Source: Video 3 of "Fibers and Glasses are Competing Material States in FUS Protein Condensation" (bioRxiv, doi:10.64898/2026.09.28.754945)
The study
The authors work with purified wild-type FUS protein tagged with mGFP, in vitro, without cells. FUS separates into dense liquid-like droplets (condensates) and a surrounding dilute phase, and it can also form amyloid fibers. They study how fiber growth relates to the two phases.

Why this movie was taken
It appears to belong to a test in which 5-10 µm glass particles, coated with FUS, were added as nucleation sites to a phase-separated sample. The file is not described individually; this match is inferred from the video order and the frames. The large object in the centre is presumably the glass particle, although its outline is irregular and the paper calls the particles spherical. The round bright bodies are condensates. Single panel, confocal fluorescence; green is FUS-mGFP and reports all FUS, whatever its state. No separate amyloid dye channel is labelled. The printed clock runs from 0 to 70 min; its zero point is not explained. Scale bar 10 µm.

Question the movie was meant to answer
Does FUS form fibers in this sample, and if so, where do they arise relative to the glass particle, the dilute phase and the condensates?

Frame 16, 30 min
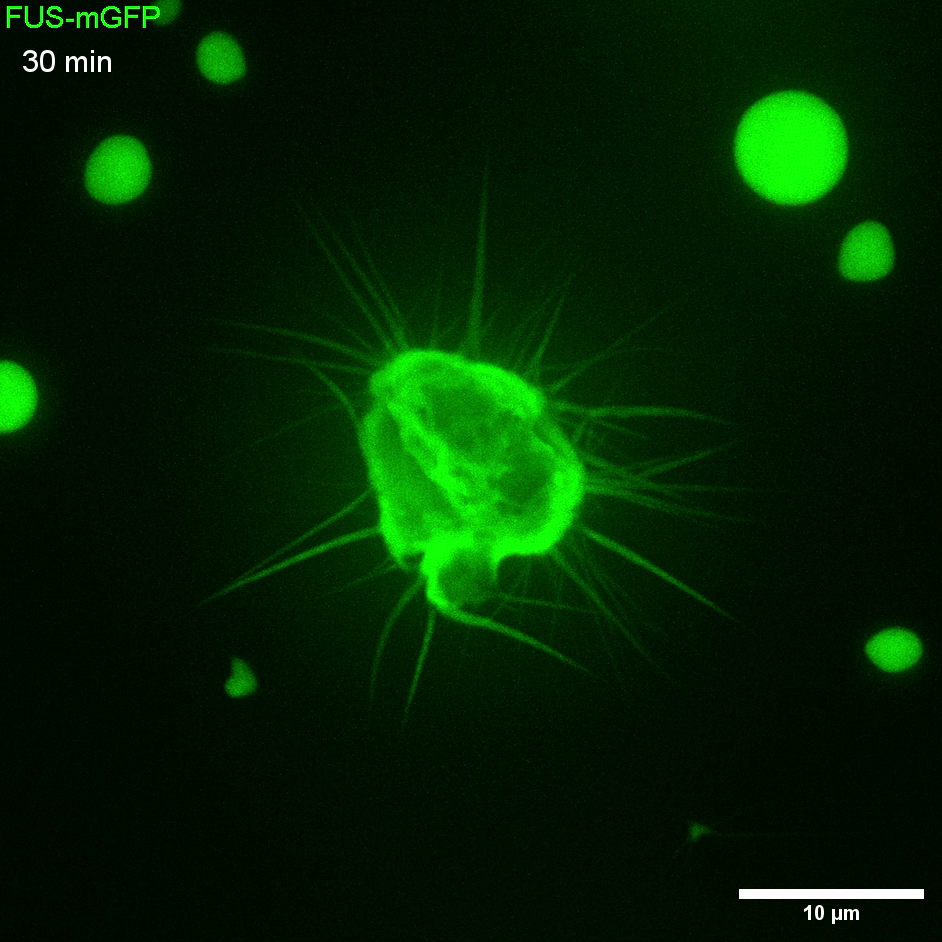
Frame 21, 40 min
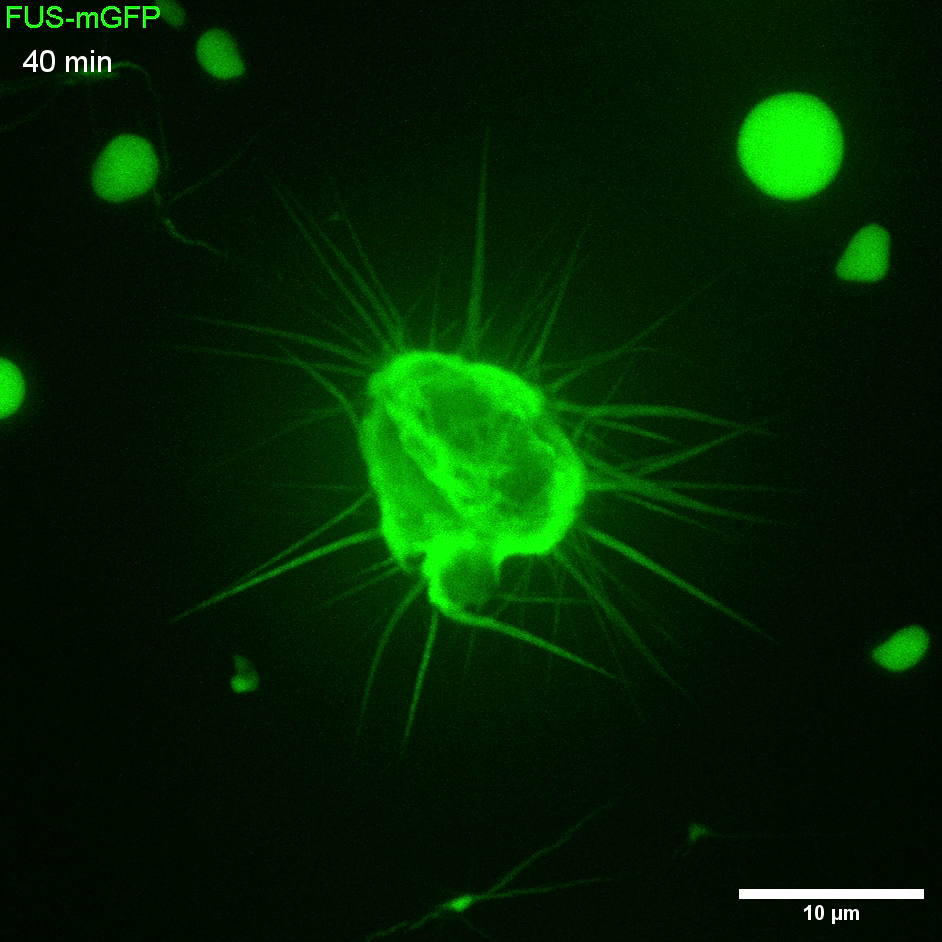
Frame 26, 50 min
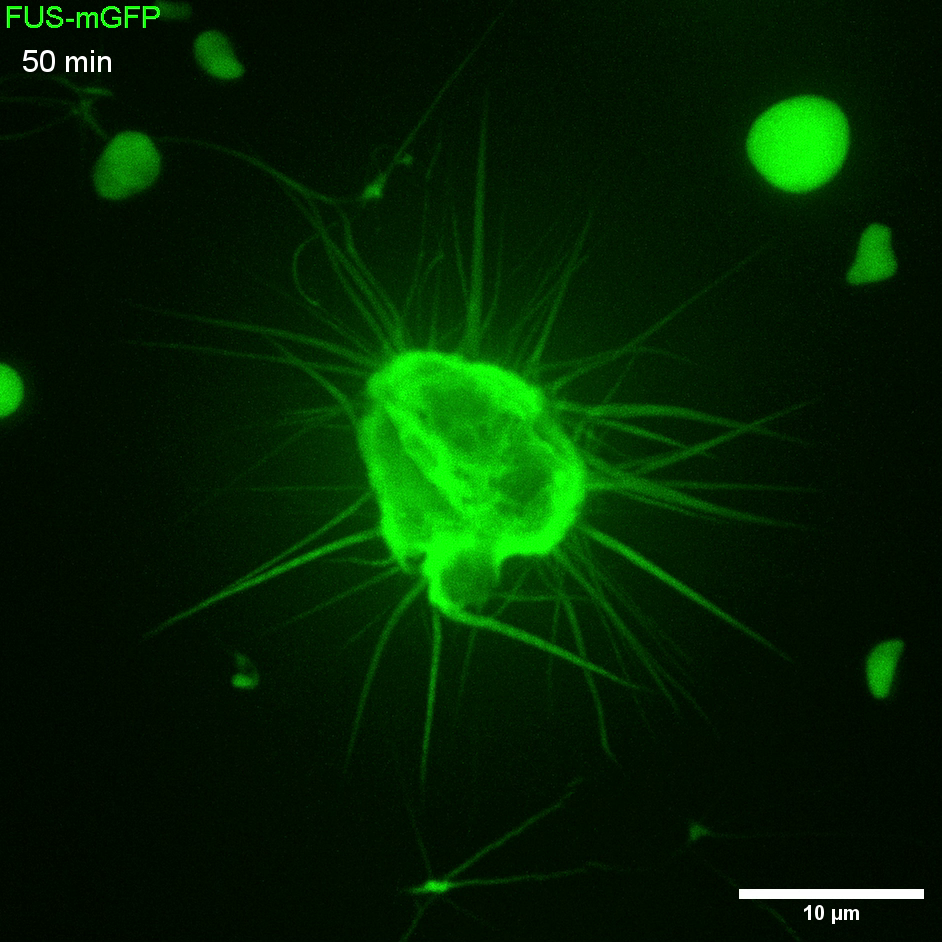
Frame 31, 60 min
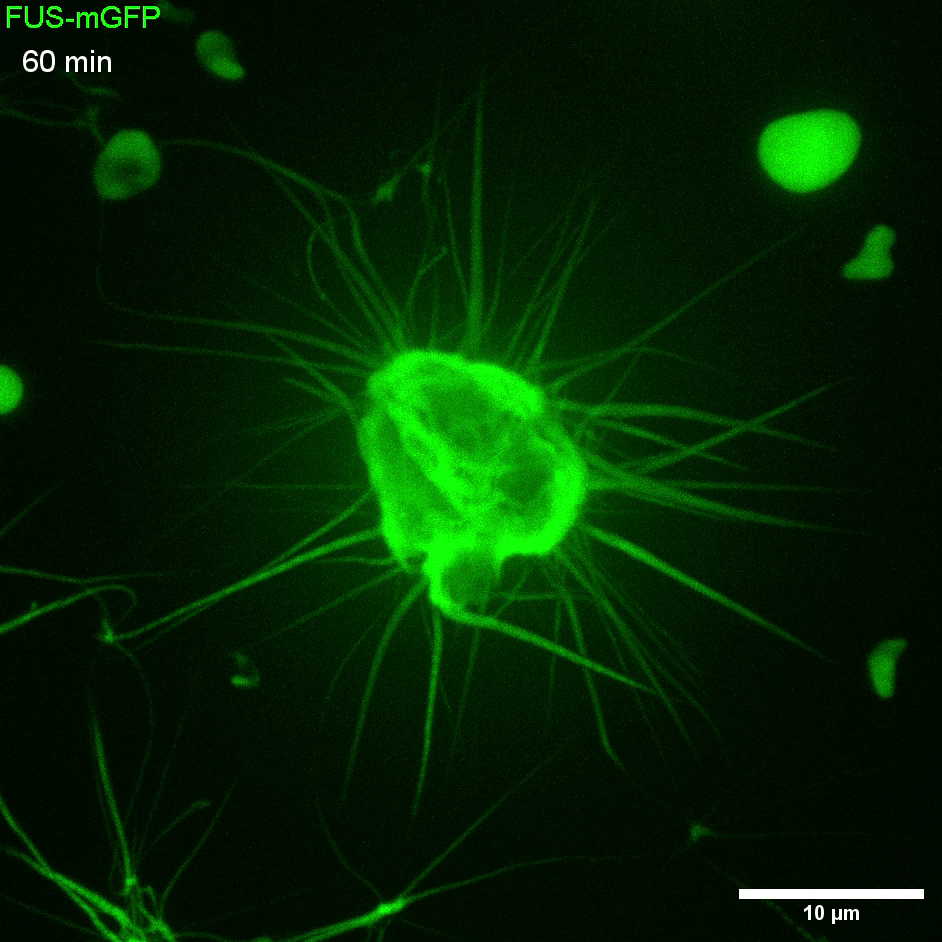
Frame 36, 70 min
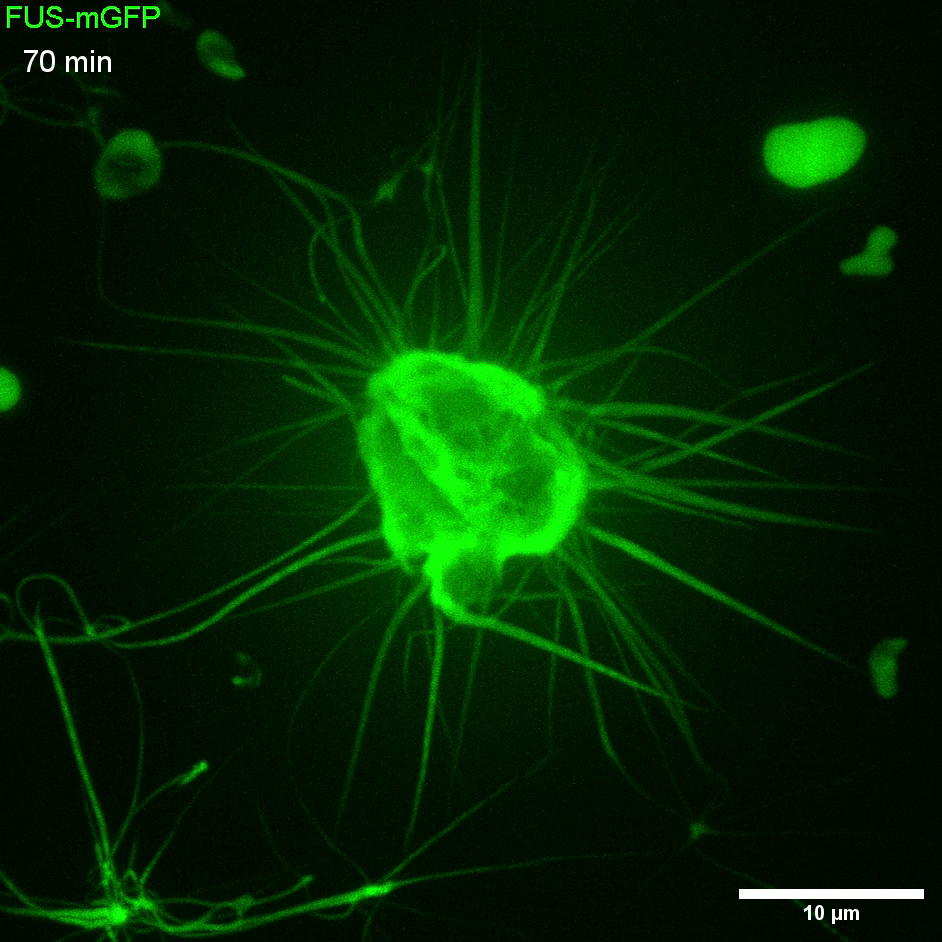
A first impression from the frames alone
A condensate hollows from within while its outline persists, after a fiber strand reaches its edge. Frames: a strand meets or overlaps this condensate's edge from 40-50 min. It dims at 50 min, has a dim centre at 60 min and a wider dim centre with a brighter rim at 70 min, with nearly unchanged outer size. Knowledge: a simple liquid losing FUS to an undersaturated dilute phase should shrink at its surface at constant density, not empty its middle. Inference: a solid or fibrous shell keeps the outline while liquid FUS inside is withdrawn, perhaps by wetting into the shell or by feeding fibers through it. The order, contact before hollowing, raises the possibility that contact seeds the shell. A vapour-like inner void, a collapsed cup, or a ring of fibers wrapped round a thinning drop are alternatives.

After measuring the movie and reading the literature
One FUS droplet empties inside a lasting outline
While protein fibers grow nearby, one of five measured FUS droplets lost almost half of its remaining protein signal in 20 minutes and went dim inside while its faint outer edge stayed put, most likely because its surface had stiffened; neither the stiff surface nor a trigger by fiber contact was tested.

FUS fibers grow from a coated glass particle while nearby condensates lose protein. The first reader flagged a condensate that seems to hollow. What could not be tested comes first: this movie has no amyloid dye, no depth series and no bleaching, so a shell and an enclosed space are inferences.

What is seen: one of five condensates tested has a clear closed dim core, absent to 50 min and present at 60 and 70 min. Its protein signal falls by 45% between 50 and 70 min. The core is off-centre, with a bright cap on one side and a thin wall on the other. Three findings limit the claim. The condensate had already shrunk by 38% before 50 min. Only its faint outer edge then holds still: the outline changes by 2% at low thresholds but falls by 62% at half-maximum, because the wall fades too. And at its weakest point the wall is only about 10 grey levels above the core. Even so, three neighbours lose 19-25% at the same low thresholds, and a round droplet shrinks as a filled disc. Bleaching and focus loss do not explain this.

Fibers reach this condensate before its core appears, but contact is not shown to be the cause. One small condensate is misshapen by 20-30 min and another becomes angular with no fiber detected beside it. Surfaces here can stop rounding up without visible contact.

The paper's other movies give partial support with dye. By the end, four of four scored dye-coated condensates (Movies 2 and 5) have closed dim cores, against none of 20 scored bare ones; in one, GFP-bright material is seen pulling away from one side of its dye-marked outline. But these take over 400 min, dye-coated condensates in Movies 1 and 4 are still filled at 100-120 min, and the bare ones are smaller and mostly from an older sample. The speed in the main movie is therefore unmatched.

I favour a stiffened surface with dense material draining from within (about 60%). A cup cut by the focal plane is the main rival (28%), since neighbours form open C-shapes; it too requires a surface that no longer rounds up.

The paper describes the fibrous shell and late crumpling, pictures a hollow-looking section (Fig 1c) and prints this condensate without comment (Fig 2b). A solid crust around removable liquid FUS is known. What is left is one possible quick case of emptying without a pipette. If it is general, outline-based volumes would miss protein lost from inside. A dye-stained z-stack of touched and untouched condensates would decide it.

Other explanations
1. Cup or dimple crossed by one optical plane, with the drop's position changing in depth (28%). For: Movie 3 is not said to be a projection; 'top', 'small' and R2 become C-shaped or crescent without a clear closed core, so open cups are common here; even the round left-edge drop dims (core 252 to 172); A's wall is low on one side. Against: A's edge stays sharp; Movie 5 is a maximum projection (Fig 4d caption) and still shows emptied compartments. A z-stack is needed and does not exist here. A cup would still need a surface that no longer rounds up.
2. Fibers wrapped round a thinning drop (8%; overlaps the best explanation). For: three strands meet A by 60-70 min, which could supply the faint outer edge. Against: the rim never gains signal and the bright part is a broad cap.
3. Bubble or vacuole in a still-liquid drop (2%). Against: non-round outline, off-centre irregular core.
4. Bleaching, focus loss, scaling or compression (1%). Against: particle brightens, edge stays sharp, two independent time points.
5. FUS fed into fibers from inside: not tested here. The paper's bleached-mark test on another fiber argues for tip growth from the dilute phase.

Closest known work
Nearest opened paper: PMC11288893 (passages). Aged FUS droplets keep a liquid interior inside a solid, beta-sheet-rich crust; when the inside is aspirated the crust remains and collapses. Same: FUS, solid surface, removable inside. Differs: one month old, emptied by pipette. Left as new: a possible emptying without a pipette, within about 70 min on the movie clock, beside growing fibers, in one condensate.
Source preprint (opened): shell and late collapse described, hollow section pictured (Fig 1c), not named.
PMC12479745 (passages): stiff shell at FUS condensate edges by 4-8 h; no emptying in the passages read.
PMC10533390 (passages): hnRNPA1 LCD dye-positive rim before starbursts; fibrils can recruit from the dilute phase or dissolving small droplets; no emptied rim in the passages read.
PMC12594852 (abstract only): hollow FUS-ERG/DNA co-condensates, a two-component system.
PMC10275875 (abstract only): vacuoles in DNA droplets by enzymatic cleavage.

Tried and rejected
Contact needed for loss of roundness: rejected ('small', R1). Rim gains signal: rejected. Constant size throughout: rejected; true only from 50 min and only at low thresholds. My earlier statement that 'top' and 'small' also hollow: narrowed; they are uneven or C-shaped but show no robust closed core. Bleaching or focus: rejected. Single plane versus projection in Movie 3: unresolved.
Measurements not used: a check outlines of 'big' and some R1 frames (merged with neighbours); whole-window pixel counts in a check's Movie 3 lines (include background); the 'dim interior' score in a check (false positives from blur, 3 of 33 bare at 0 min in Movie 5, 12 of 26 in Movie 7); dye-positive bodies in Movie 7 (irregular seed clumps, 1 of 3 already scores at 0 min); a fixed ~160 px object at 0.83 in Movie 2, unchanged from 160 to 740 min and probably label text. Edge-touching and small bodies are excluded in a check, so its counts are of scored bodies only. Whole-field values in a check include free fibers and brightness jumps. Literature: 7 searches of open abstracts; no match does not prove absence.

